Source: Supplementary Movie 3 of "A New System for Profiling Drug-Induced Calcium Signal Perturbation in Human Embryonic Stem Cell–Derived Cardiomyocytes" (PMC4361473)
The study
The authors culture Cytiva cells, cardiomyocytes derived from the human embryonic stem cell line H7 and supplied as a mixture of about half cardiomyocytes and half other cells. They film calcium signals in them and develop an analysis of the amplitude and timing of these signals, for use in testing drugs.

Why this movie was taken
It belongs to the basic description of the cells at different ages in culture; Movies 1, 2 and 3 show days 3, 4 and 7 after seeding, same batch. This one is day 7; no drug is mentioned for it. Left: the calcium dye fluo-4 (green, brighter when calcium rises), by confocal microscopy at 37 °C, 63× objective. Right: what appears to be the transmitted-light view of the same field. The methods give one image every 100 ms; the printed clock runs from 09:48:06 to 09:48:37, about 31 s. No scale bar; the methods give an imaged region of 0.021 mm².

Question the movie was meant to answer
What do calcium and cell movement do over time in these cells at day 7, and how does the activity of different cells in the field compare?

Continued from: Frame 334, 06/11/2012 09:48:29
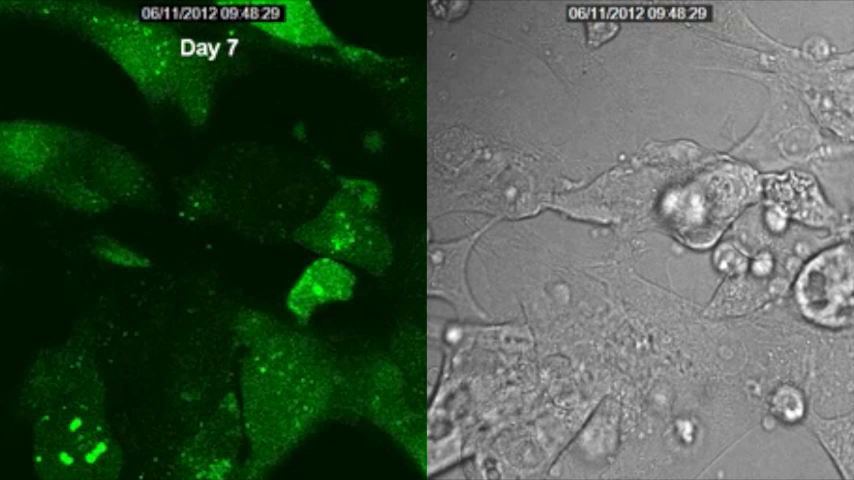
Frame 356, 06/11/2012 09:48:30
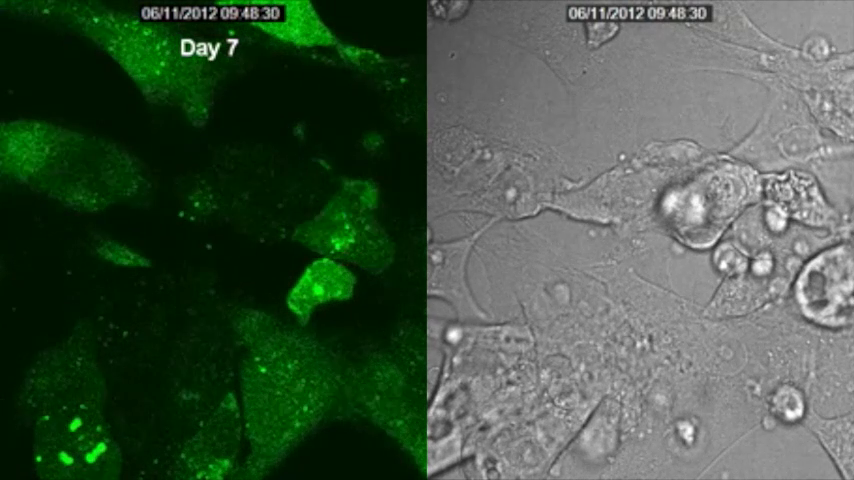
The beating cells complete one more spontaneous cycle and end almost where they began, near low calcium. The repeat interval again fits about 1.5 seconds, so neither the trigger nor the refilling of calcium stores appears to be failing. In the last two images before the beat, a patch beside the left cell's nucleus brightens alone, and a smaller area at the middle cell's lower edge joins it. Local release before the common rise is the likely cause.

The left cell adds detail to the fall. After a rapid rise it holds high, even calcium for a few frames, drops steeply, then drains slowly. A short plateau probably reflects continuing entry and release balancing removal by SERCA and the exchanger, although partial dye saturation could also flatten it. The far end is still the last part to clear.

The middle cell is dimming while the left cell and the upper cell's tip remain bright. The punctum is present at rest, missing through the peak and much of the decay, and faintly back in its original place as calcium nears rest, which supports full recoil after contraction. The spindle and lower right cells do not cycle.

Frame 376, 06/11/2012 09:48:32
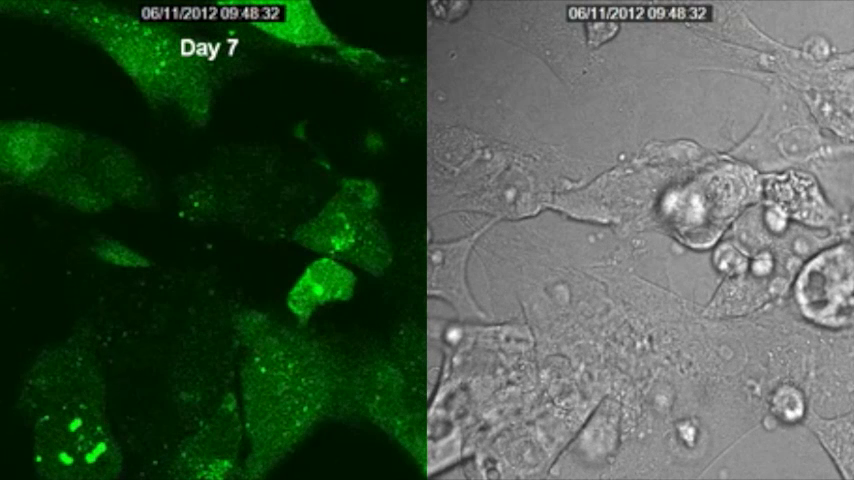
The beating cells rest at low calcium, fire once more and clear most of it again, so the roughly 1.5-second spontaneous rhythm persists without obvious fatigue.

At onset, the left cell's fluo-4 rises around its dark nucleus and in the cytoplasm of its far end, with a dimmer band between. Calcium then evens out within a few frames, as expected if release starts in separate regions and diffusion joins them. The rounded patch inside the far end has made only about two fifths of its rise at that moment and is again the last to clear, so it behaves like a second, slower nucleus, of this cell or of an overlapping myocyte.

The middle cell peaks early and dims while the left cell is evenly bright and the upper cell's tip is still near its peak. The punctum below is visible at rest and still at full strength while the left nucleus is dark. It is gone one image, about 0.1 s, later, when that nucleus has filled, and is faintly back now. Visible shortening therefore follows the start of release and coincides with nuclear filling. The spindle and lower right cells again do not cycle.

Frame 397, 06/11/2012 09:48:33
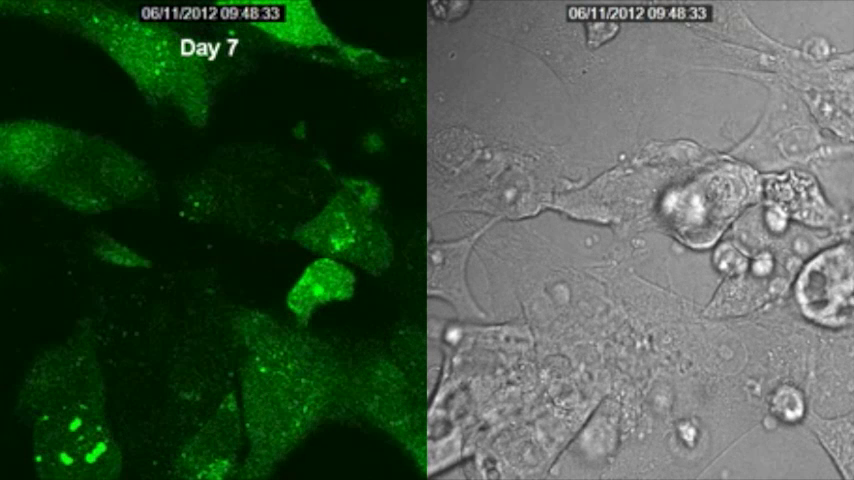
The beating cells finish clearing calcium, rest briefly, fire once more and are again partway down, so the spontaneous rhythm of roughly 1.5 seconds continues without obvious weakening. In the last images of the rest, a patch beside the left cell's nucleus brightens and spreads slightly on its own, resembling a local release that precedes the common rise by about 0.2 s. The left, middle and right-hand cells are then all bright within a few frames of the lowest point. The upper cell is also well up by then.

As the left cell drains, its far end stands out as a rounded disc bordered by much dimmer cytoplasm, then fades toward rest. That outline resembles a nucleus losing calcium slowly through its pores and agrees with its slow filling at onset, though whose nucleus it is stays open.

The middle cell keeps an oval brighter zone near peak and is almost dark now, ahead of its neighbours. The punctum below stays visible through rest, vanishes with the rise and has not clearly returned, consistent with recoil trailing calcium removal. The spindle again does not cycle.

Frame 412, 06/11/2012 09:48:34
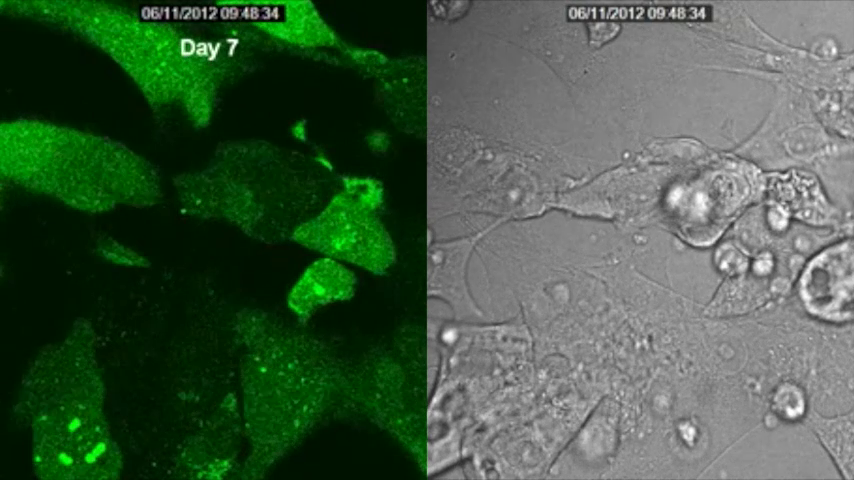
The beating cells drain their remaining calcium, rest with low fluo-4 signal and fire again on the same rhythm, ending this time near the top of the transient. The left cell goes from its dimmest state to strong but uneven signal within a few frames: the far end's outer cytoplasm and the cytoplasm beside the nucleus lead, with a dimmer band between them that soon evens out, while the rounded patch within the far end fills later. Release that starts in separate regions and is then joined by diffusion still fits. The upper cell's tip fills last and is now bright.

The middle cell loses much of its brightness just after its first rise, while every beating neighbour is still climbing or at plateau. Its internal spots shift and the punctum below disappears over the same few frames, and its attached bodies are displaced in transmitted light. This timing makes contraction out of the focal plane a likelier main cause of its early dimming than unusually fast SERCA or exchanger clearance, though both could contribute. The spindle again does not cycle.

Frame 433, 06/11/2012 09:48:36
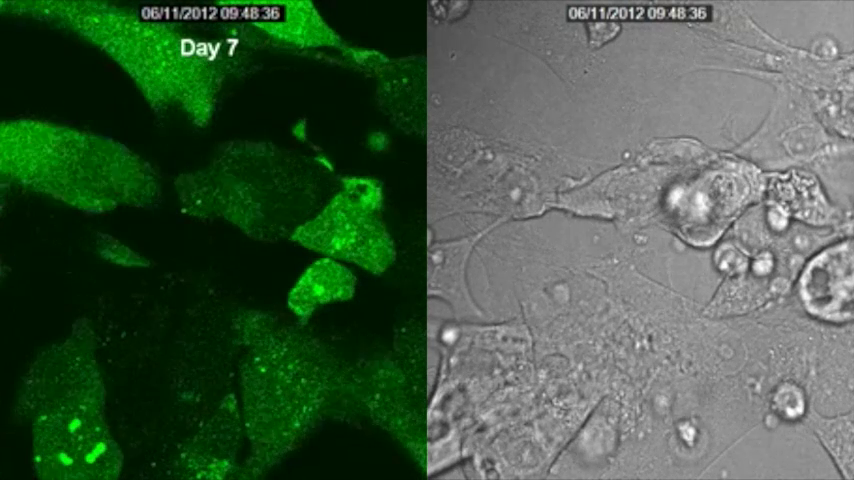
The beating cells clear their calcium over most of a second, rest at low fluo-4 signal, then fire again within a few frames on the same roughly 1.5-second rhythm, so pacing and store refilling hold up. About 0.2 s before this beat the middle cell releases calcium locally: a rounded area brightens sharply, spreads and weakens in the next image, and then every beating cell rises. An earlier rest showed the same kind of event at nearly the same site, so it is probably a region of easily triggered ryanodine receptors. The left cell is evenly bright at its peak, but the cytoplasm toward the middle cell is now fading while its far end stays high.

The middle cell is already almost dark during decay while its internal spots still keep their contracted arrangement. The spots regain their resting pattern, and the punctum below returns, only during the low-calcium pause; both change again with the new rise. Mechanical recovery therefore trails loss of fluo-4 signal, as before.

The spindle shows no change consistently tied to its neighbours' beats.

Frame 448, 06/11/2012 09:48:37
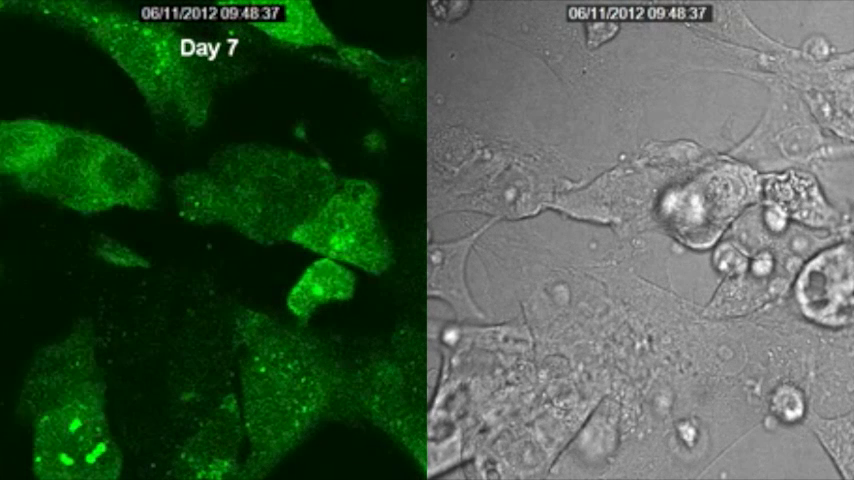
The beating cells clear their calcium over about a second, rest, and fire again at the movie's end, so spontaneous pacing and store refilling hold for the full 31 s. In the left cell, fluo-4 drains first from the cytoplasm and last from the far end. During the rest the middle cell brightens faintly at its usual local release site, well before the next beat. The new release leaves the left nucleus a sharp dark disc. The dimmer band beside it now looks rounded, but it did not stay bright during decay as the nucleus did, so a zone poor in release sites is likelier than a further nucleus there. The patch that both lags and outlasts the cytoplasm lies in the far end.

The middle cell is brightening while its internal spots and the punctum below still hold their resting positions, again placing release before shortening.

At day 7, then, several cells share a regular rhythm of about 1.5 seconds, probably through electrical coupling, and any order among them is finer than these images resolve. The compact, spindle and lower right cells show no clear transients of their own and may be non-myocytes. The lower right cell alone has faded substantially, to roughly 70% of its starting signal.

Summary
Several touching cells behave as spontaneously beating cardiomyocytes. In such cells generally, an action potential admits calcium, which triggers sarcoplasmic reticulum release; troponin starts shortening, and SERCA and the exchanger restore rest. Here the left, middle, right-hand, lower left and upper cells, and a dim cell at the far edge, cycle together from 09:48:06 to 09:48:37. They make 21 transients and the onset of another, 1.47 s apart on average (about 41 per minute, varying by about 2%), without obvious change in the main cells' strength. Fluo-4 rises within a few frames and falls over about a second. In the left cell, calcium rises around a dark nucleus (09:48:06, 09:48:37), fills it, then lingers there and longest in a rounded patch of the far end (09:48:14, 09:48:22). The middle cell's spots shift with each beat and recover during rest, as contraction and recoil would produce. In several rests, mostly later in the movie, a small area of the left or middle cell brightens alone before the beat. The compact, spindle and lower right cells show no transients of their own. The shared rhythm suggests electrical coupling, which the movie does not test.

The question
The movie answers this clearly for calcium rhythm, partly for movement. At least six cells or cell parts cycle on one regular rhythm, shown by rise frames (09:48:06, 09:48:37) against low-calcium frames (09:48:14, 09:48:22, 09:48:30). They differ in detail: the upper cell and the left cell's far end clear last. The upper cell often looks late, but images appear to be recorded line by line over about 0.1 s starting on its side. Allowing for that, its cytoplasm rises about when the right-hand cell's does, so no firing order can be read. Three cells do not cycle, but without cell-type markers they could be non-myocytes or quiescent myocytes; the lower right one slowly loses about 30% of its signal, from calcium, dye or focus. Movement follows release in the middle cell, is greatest about 0.4 s after onset and recovers slightly after fluo-4. The lower left group and bodies at the far edge move at least as much. Shortening itself was not measured, and focal shifts alter fluo-4 brightness.

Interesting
First, the left cell's nucleus lags at each rise and outlasts its cytoplasm during decay. The far-end patch and a rounded zone in the upper cell do the same more slowly, so they are probably nuclei too. Slower nuclear rise and decay, attributed to calcium diffusing in from the cytosol, is known in human embryonic stem cell-derived cardiomyocytes [PMC6466844], and could matter for transcription. I am confident of the lag, less of whose nucleus the far one is; a DNA dye would settle that.

Second, local calcium release precedes some beats, twice at nearly the same middle-cell site (around 09:48:25 and 09:48:35). In sinoatrial cells such releases drive exchanger current that hastens the next action potential [PMC3695077]. I am confident of the events, not of a pacing role, since most beats lack a visible one and one faded before its beat. Faster imaging with voltage recording, and ryanodine, would test it.

Third, the middle cell dims before its neighbours as its internal spots shift, except in an oval zone that holds a plateau like theirs. Contraction out of focus probably mimics fast clearance, which would bias drug measurements of decay; confidence is moderate. Blocking contraction with blebbistatin, or using a ratiometric dye, should abolish the early dimming if movement causes it.

